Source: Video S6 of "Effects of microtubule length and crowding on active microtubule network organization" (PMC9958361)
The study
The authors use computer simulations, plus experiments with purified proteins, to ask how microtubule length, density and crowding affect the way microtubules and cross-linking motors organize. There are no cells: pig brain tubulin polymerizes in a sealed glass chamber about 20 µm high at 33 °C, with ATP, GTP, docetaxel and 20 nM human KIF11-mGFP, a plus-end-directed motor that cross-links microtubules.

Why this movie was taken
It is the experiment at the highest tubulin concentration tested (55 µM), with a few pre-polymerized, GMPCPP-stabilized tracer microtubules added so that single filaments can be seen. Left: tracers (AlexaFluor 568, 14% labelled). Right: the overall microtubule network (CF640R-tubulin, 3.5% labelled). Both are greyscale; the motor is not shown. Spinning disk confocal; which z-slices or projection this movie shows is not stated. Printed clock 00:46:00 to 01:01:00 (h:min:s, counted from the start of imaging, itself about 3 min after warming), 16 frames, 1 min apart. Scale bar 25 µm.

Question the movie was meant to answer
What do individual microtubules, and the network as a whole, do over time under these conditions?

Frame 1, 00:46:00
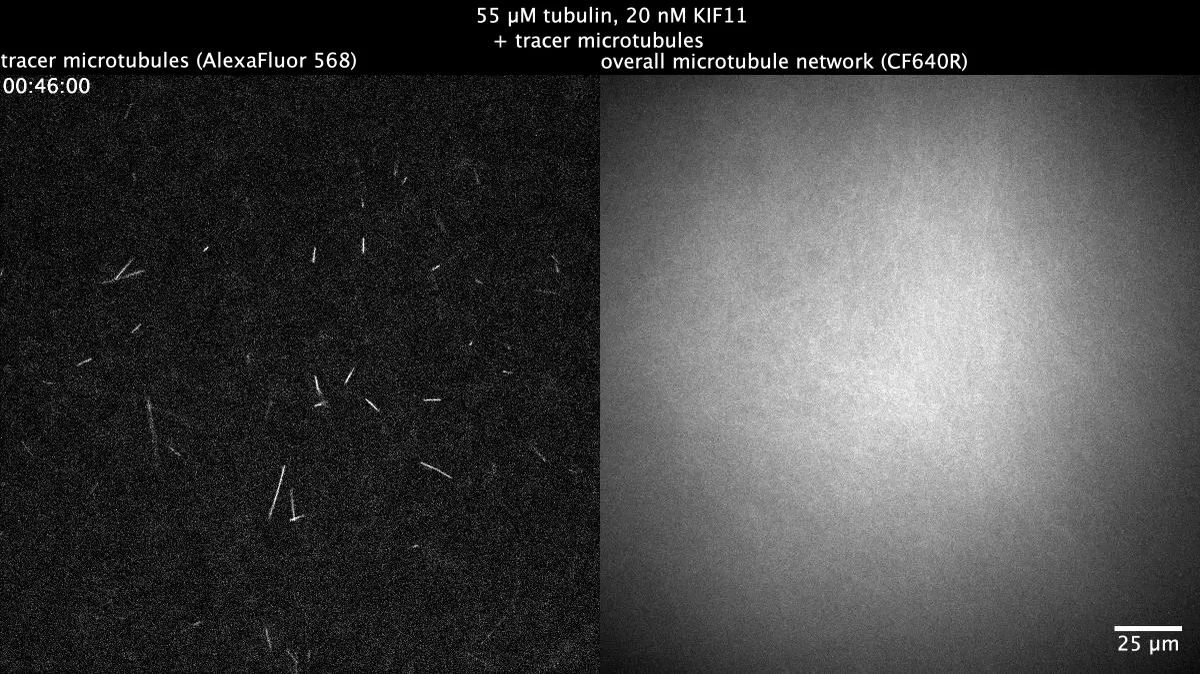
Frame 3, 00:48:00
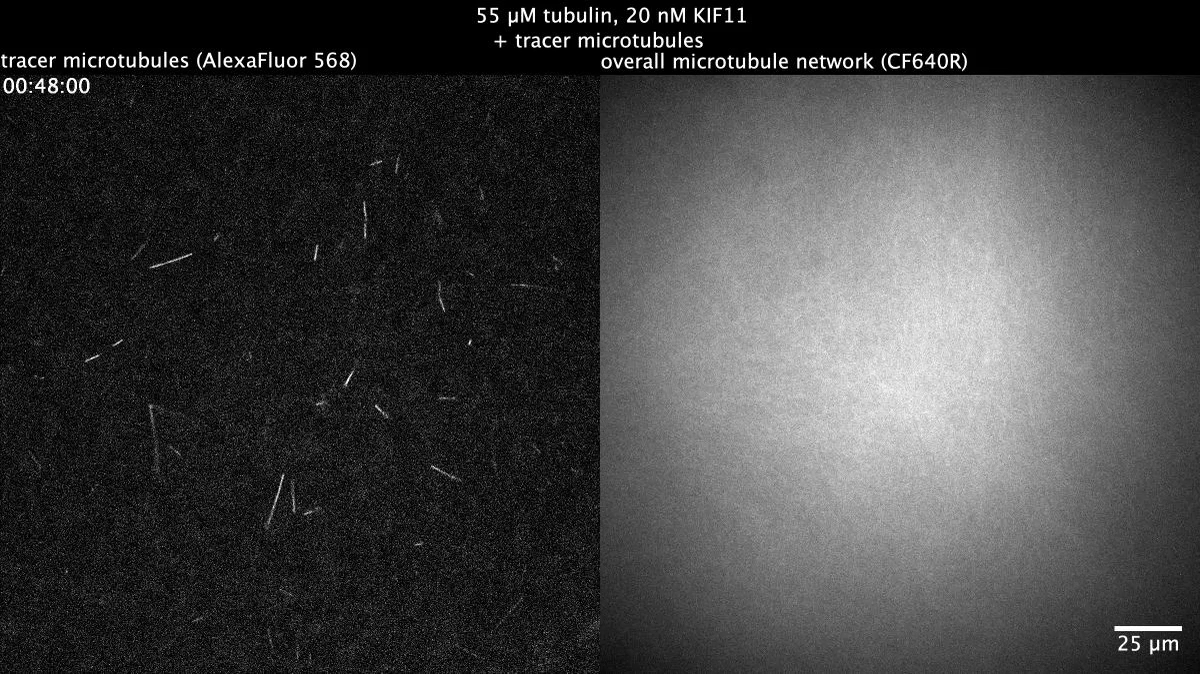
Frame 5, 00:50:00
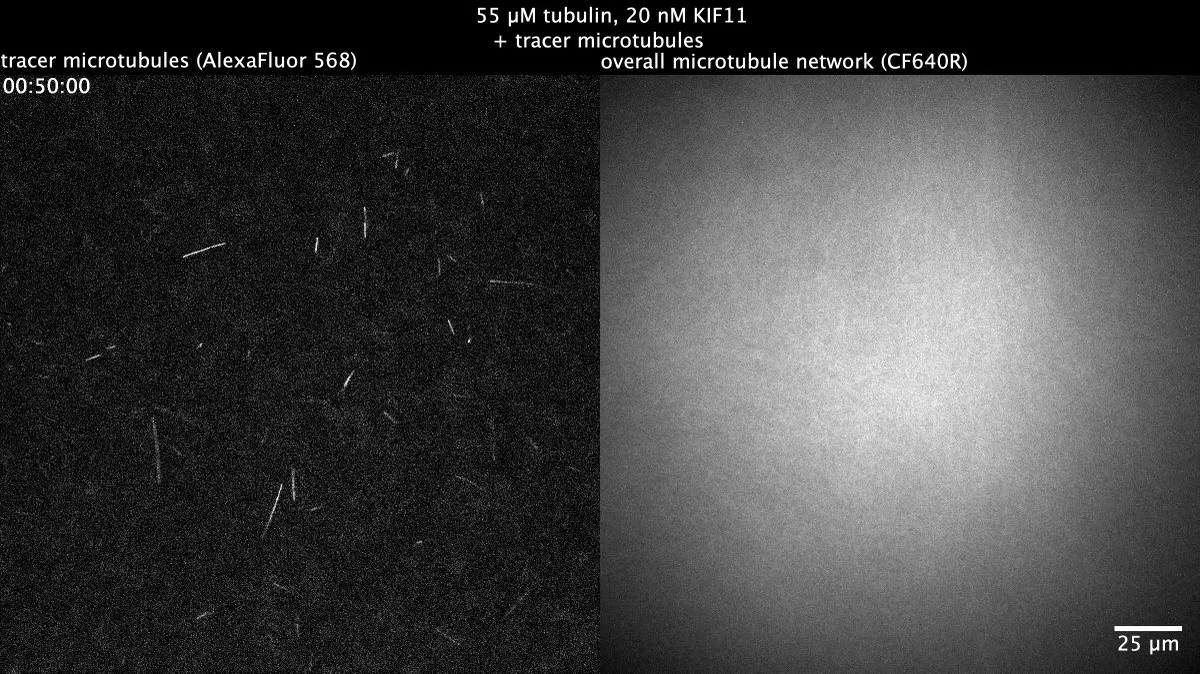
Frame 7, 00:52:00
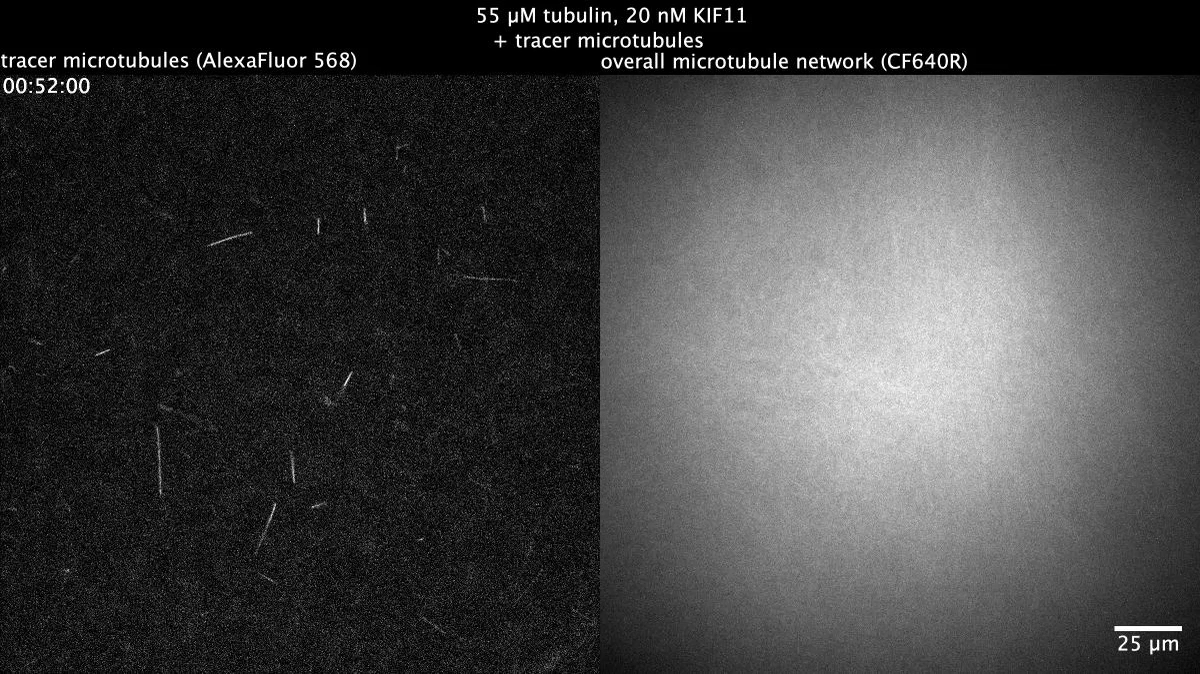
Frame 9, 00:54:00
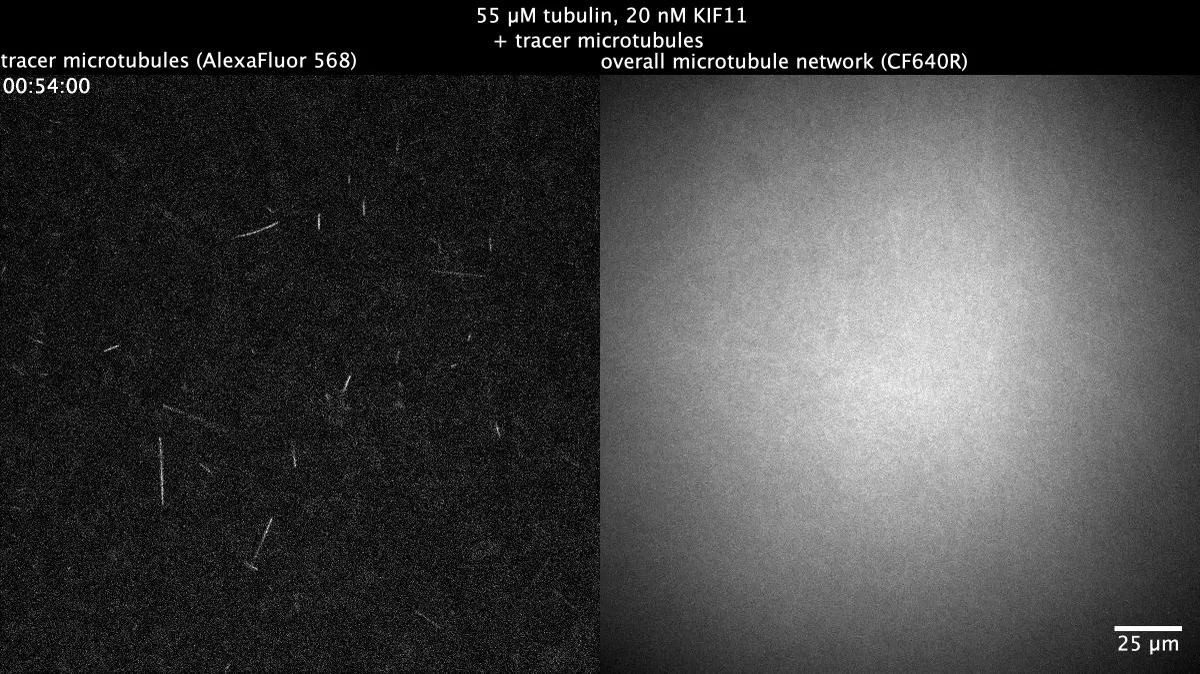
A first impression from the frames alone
Filaments change pace and stall but none clearly reverses. Seen: the longest rod goes one way for 15 minutes (about 30-35 µm), an upright rod at the right goes one way for about 8 minutes (about 25-30 µm), two short upright rods at the top mostly move the opposite way, and stalled rods that restart do not obviously turn back. Inference: direction looks like a fixed property of each filament (its polarity) while speed is set by surroundings. If direction depended on the momentary majority polarity of neighbours, a filament travelling tens of µm should sometimes reverse. This resembles self-straining active gels, where each filament moves according to its own polarity. The wide speed range (near zero to about 150 nm/s) does not fit the simplest form, which expects nearly one speed.

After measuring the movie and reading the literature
Gliding microtubules change pace but rarely turn back
In one movie of a dense, disordered microtubule mesh driven by the motor KIF11, 33 of 34 marked filaments that could be scored kept gliding the same way along their own axis while their speed varied widely, which fits, but does not prove, a direction set by each filament's built-in polarity.

A microtubule has two unlike ends, and a motor that walks to the plus end pushes the filament it stands on minus end first. In a disordered mesh the question is whether a filament's heading belongs to it or to its neighbours. That cause could not be tested here: no tracer is polarity-marked, and no movie lacks the motor. What can be tested is whether headings persist.

They do. I tracked 52 tracers in one movie; the longer tracks average 34 nm/s, matching the paper's 32. After removing mislinked stretches, 243 of 332 steps were large enough to sign: 234 forward, nine backward. First and second halves of a track agree in 33 of 34 scorable cases. Artificial reversing rods were caught in 125 of 126 steps.

'None reverses' should be softened. A short rod on the left probably slips back 1.5 µm before going on, though a noisier second fit does not confirm it and leaves a few other brief retreats unresolved. Two head-on meetings end with one rod visible; loss from focus is likelier than a hidden reversal, but not proved. Of six stalls, two restart cleanly the same way and the others are weaker or near noise.

Bulk flow is not the cause: 13 of 28 near-parallel neighbour pairs move oppositely, and the network barely moves. If neighbours redrew the heading every ten minutes, about 10% of steps should run backward; 3.7% do. Slower redrawing cannot be excluded by a 15-minute movie.

The interpretation is partly supported. Polarity-set heading is the natural reading and is what the authors draw in their graphical abstract and adopt as convention in their simulation. That speed is set by surroundings is inferred. Lack of reversal does not favour self-straining gels, because weakly linked gels keep the same sign; speed against local polarity would be needed. The wide speeds are real: tracks reach 96 nm/s, while simulated tracks stop near 30.

The paper reports axial gliding, mean speed and a broad histogram; I found no reversal count. The rule is known: PMC9135453 restates it from Fürthauer et al. 2019 for heavily linked nematic bundles. What remains is a count for an isotropic KIF11 mesh: useful, modest, and expected. One movie and one-minute sampling limit it.

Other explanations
1. Direction redrawn by neighbours (random partner): models predict 36% opposite steps for redrawing each minute, 10% at 10 min, 6% at 20 min, 2.6% at 50 min; observed 9 of 243 (3.7%). Fast switching (10 min or less) is disfavoured; slow switching, beyond the movie's 15 min, is not excluded. About 10%.
2. Bulk flow or stage drift as the cause: 13 of 28 near-parallel neighbour pairs move oppositely, and tracers average about 5 px/min against about 1 px/min drift or less. Below 2%.
3. Missed reversals: reversals under 1 min or in rods leaving the focal slices would not be seen. In 2 of 2 head-on meetings followed (T1, T5, frames 5-7) only one rod is visible afterwards; in T5 summed intensity rises at frame 6 (5467) and falls at frame 7 (3590), so loss from focus is likelier than a hidden reversal, but neither is proved. About 8%.
4. Tip growth mistaken for gliding: both ends of the bright rods move together in the kymographs. Excluded for those.

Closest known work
PMC9135453 (aLENS; passages opened) is nearest for the rule: it summarises Fürthauer et al. 2019 (not itself opened; not found in the search) as microtubules moving at constant velocity in a direction determined by individual polarity, independent of local average polarity. Same: heading from own polarity. Differs: aligned nematic bundle, XCTK2, photobleached lines; here isotropic mesh, KIF11, single tracers, wide speeds.
PMC9958361 (source; passages, Figure 7, S6 and graphical abstract opened): same filaments, speed spread and scheme; no reversal or stall count found.
PMC6198040 (passages opened): simulated KIF11 networks have negative mean velocity along polarity; population mean only.
PMC10933839 (opened): nothing on reversal in the passages returned.
PMC10987665: abstract only.
Left as new: the count of direction persistence per tracer in one isotropic KIF11 mesh.

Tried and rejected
T1's apparent down-then-up reversal: the tracker began on another rod on the same line. T5's backward steps in frames 3-6: an oncoming rod merging in. T43: probable identity switch. T28 frame 15: visible part shortened for one frame. T29: nearly still; its 2 µm drift-corrected shift is about the size of the drift correction. Speed against length: Spearman 0.41, p 0.07, n 21, not claimed. The straight-axis fixed-length fit of a check is too noisy to settle single steps (errors up to 2.9 µm, and zero where the search hit long rods), so it neither confirms nor clears the small retreats.

